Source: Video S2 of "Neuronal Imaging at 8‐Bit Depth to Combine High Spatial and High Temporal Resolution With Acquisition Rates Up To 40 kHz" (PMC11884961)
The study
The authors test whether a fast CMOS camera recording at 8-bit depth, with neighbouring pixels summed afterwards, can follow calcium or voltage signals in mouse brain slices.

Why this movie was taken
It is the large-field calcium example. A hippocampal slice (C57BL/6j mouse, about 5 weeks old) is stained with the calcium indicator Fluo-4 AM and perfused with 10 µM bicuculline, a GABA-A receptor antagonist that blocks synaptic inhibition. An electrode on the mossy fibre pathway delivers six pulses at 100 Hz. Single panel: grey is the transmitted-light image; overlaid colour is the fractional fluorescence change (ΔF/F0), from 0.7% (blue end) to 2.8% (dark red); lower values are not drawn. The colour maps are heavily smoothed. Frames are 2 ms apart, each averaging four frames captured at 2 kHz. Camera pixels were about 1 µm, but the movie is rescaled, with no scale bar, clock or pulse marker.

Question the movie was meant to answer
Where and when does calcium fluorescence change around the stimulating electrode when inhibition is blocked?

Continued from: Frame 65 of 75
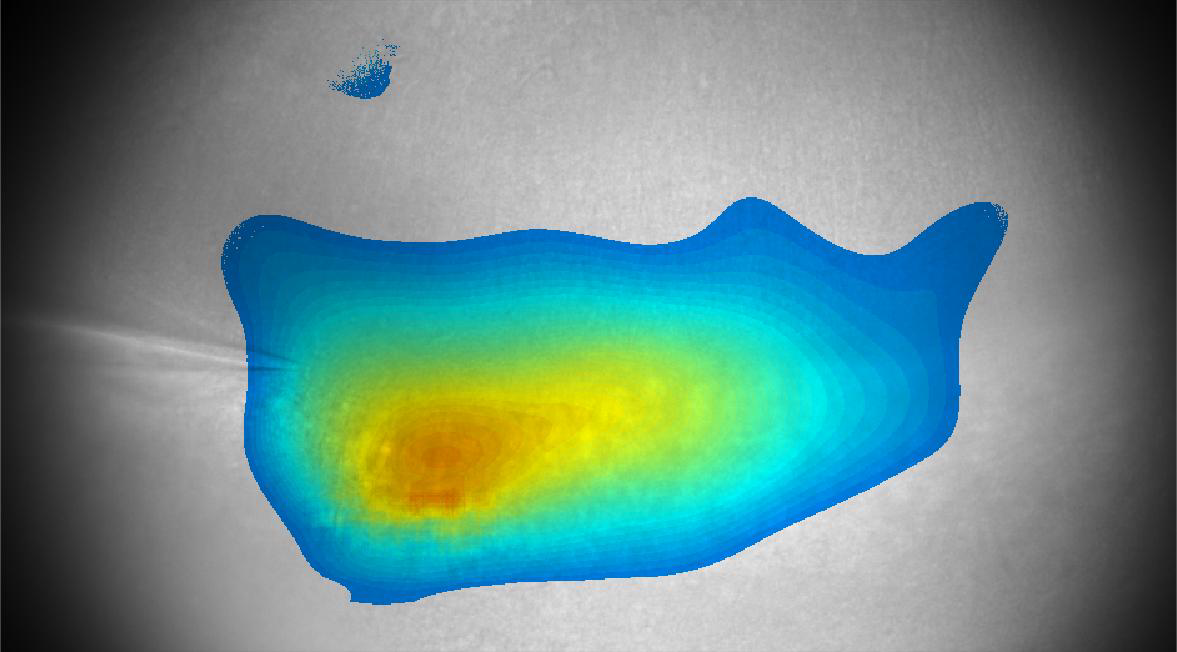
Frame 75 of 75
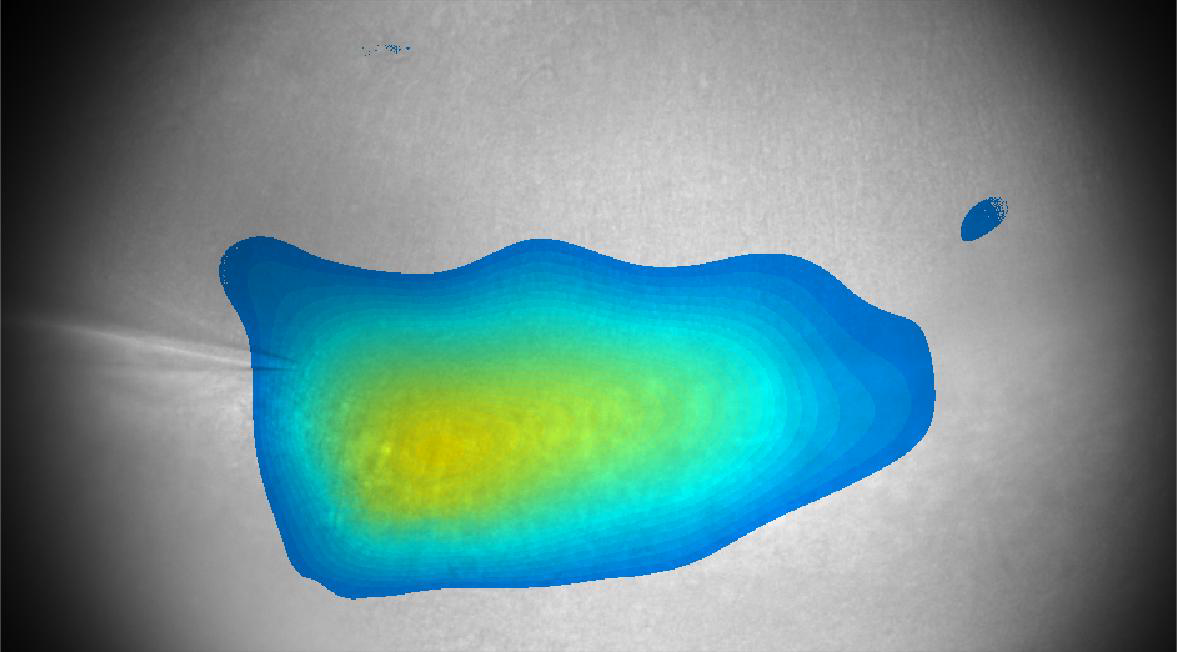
Cells along the pathway are still clearing calcium as the movie ends, at least 64 ms after the last pulse by the earlier timing argument. Over 20 ms the Fluo-4 peak falls from about 2.0% to roughly 1.7% without clearly moving, and the downstream band fades with it, apart from a brief rebound early on. About two-thirds of the peak signal remains, and that fraction is nearly the same in strong and weak regions, so one common recovery governs the whole territory. This slow decline fits pumps and exchangers working against dye and cell buffers, though sparse firing could prolong it.

The far extension vanishes within 2 ms, returns whole in the next frame, vanishes again, and later reappears only as a detached patch. Clearance cannot do that, and I gave its persistence too much weight: a weak response hovering near 0.7% or uneven baseline in dim tissue would fit equally well.

Overall, calcium rose beyond the electrode, spread along one band, plateaued and declined. No second wave or self-sustained discharge appeared. The drug-free companion recording, from a different electrode placement, peaks as high near the electrode and decays similarly but reaches much less far, so bicuculline probably widened the response without prolonging it.

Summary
Mossy fibres carry spikes from dentate granule cells to CA3, whose pyramidal cells excite one another and, through Schaffer collaterals, CA1. Fluo-4 pools calcium entering boutons, dendrites and somata; in closely related recordings tetrodotoxin abolished this fast signal, so spiking neurons, not glia alone, produce it (PMC11727817). No tissue exceeded threshold until 34 ms, when calcium rose in one patch just beyond the electrode. By 54 ms the core reached about 2.2% and the response stretched along the mottled band, too fast for calcium diffusion, so spikes and probably synapses carried it. The core climbed in late steps at about 64, 74 and 84 ms, matching the 10 ms pulse interval, to about 2.6% at 84–90 ms. The sixth pulse fell no later than about 84 ms. Calcium then declined, to about 2.1% at 112 ms and 1.7% at 148 ms, by the same fraction everywhere, as pumps, exchangers and buffers probably outpaced entry. No second wave appeared despite blocked GABA-A inhibition.

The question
The movie answers most of this. Where: calcium rose most a short distance beyond the electrode tip and spread mainly along the band away from it, probably toward CA1 (frames 18, 28 and 38), with weaker changes in flanking tissue. When: it crossed threshold at 34 ms, climbed until about 84–90 ms, then fell (frames 48, 57, 65 and 75). Downstream tissue rose almost in step with the core and the farthest lagged by only a few milliseconds, so much of the visible advance is weak response passing 0.7%. Exact latency is unknown because pulses are unmarked, and smoothing, scattered light and noise reshape the outer boundary. In the drug-free companion movie (S1) the peak near the electrode was similar, but the response covered little more than half the area and reached about 60% as far. That fits GABA-A inhibition confining the spread, but electrode placement differs, so it is not a paired test.

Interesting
1. The response peaks away from the tip and has a strong downstream arm (frames 38–48). Directly stimulated axons or synaptically driven cells could form it. In the related study without bicuculline, blocking glutamate receptors left about half the signal at the electrode but only a third or less 100 µm away (PMC11727817), so the arm is probably mainly synaptic. The same test here, with DCG-IV for mossy fibre release, would check.

2. About two-thirds of the peak signal remains at 148 ms, in strong and weak regions alike and in the drug-free core too. I am fairly sure of this. Shared slow clearance and dye buffering explain it more simply than local late firing. A low-affinity dye, with voltage imaging or field recording, would separate these.

3. Disinhibition seems to widen the response without prolonging it. In the related study, too, bicuculline gave signals 300 µm away where controls showed none, with similar decay at the electrode (PMC11727817). GABA-B inhibition, few surviving connections or a brief train could prevent a self-sustained discharge. I am moderately sure, since weak firing could be hidden. Longer recordings before and after bicuculline in one slice, then adding a GABA-B antagonist, would test this.

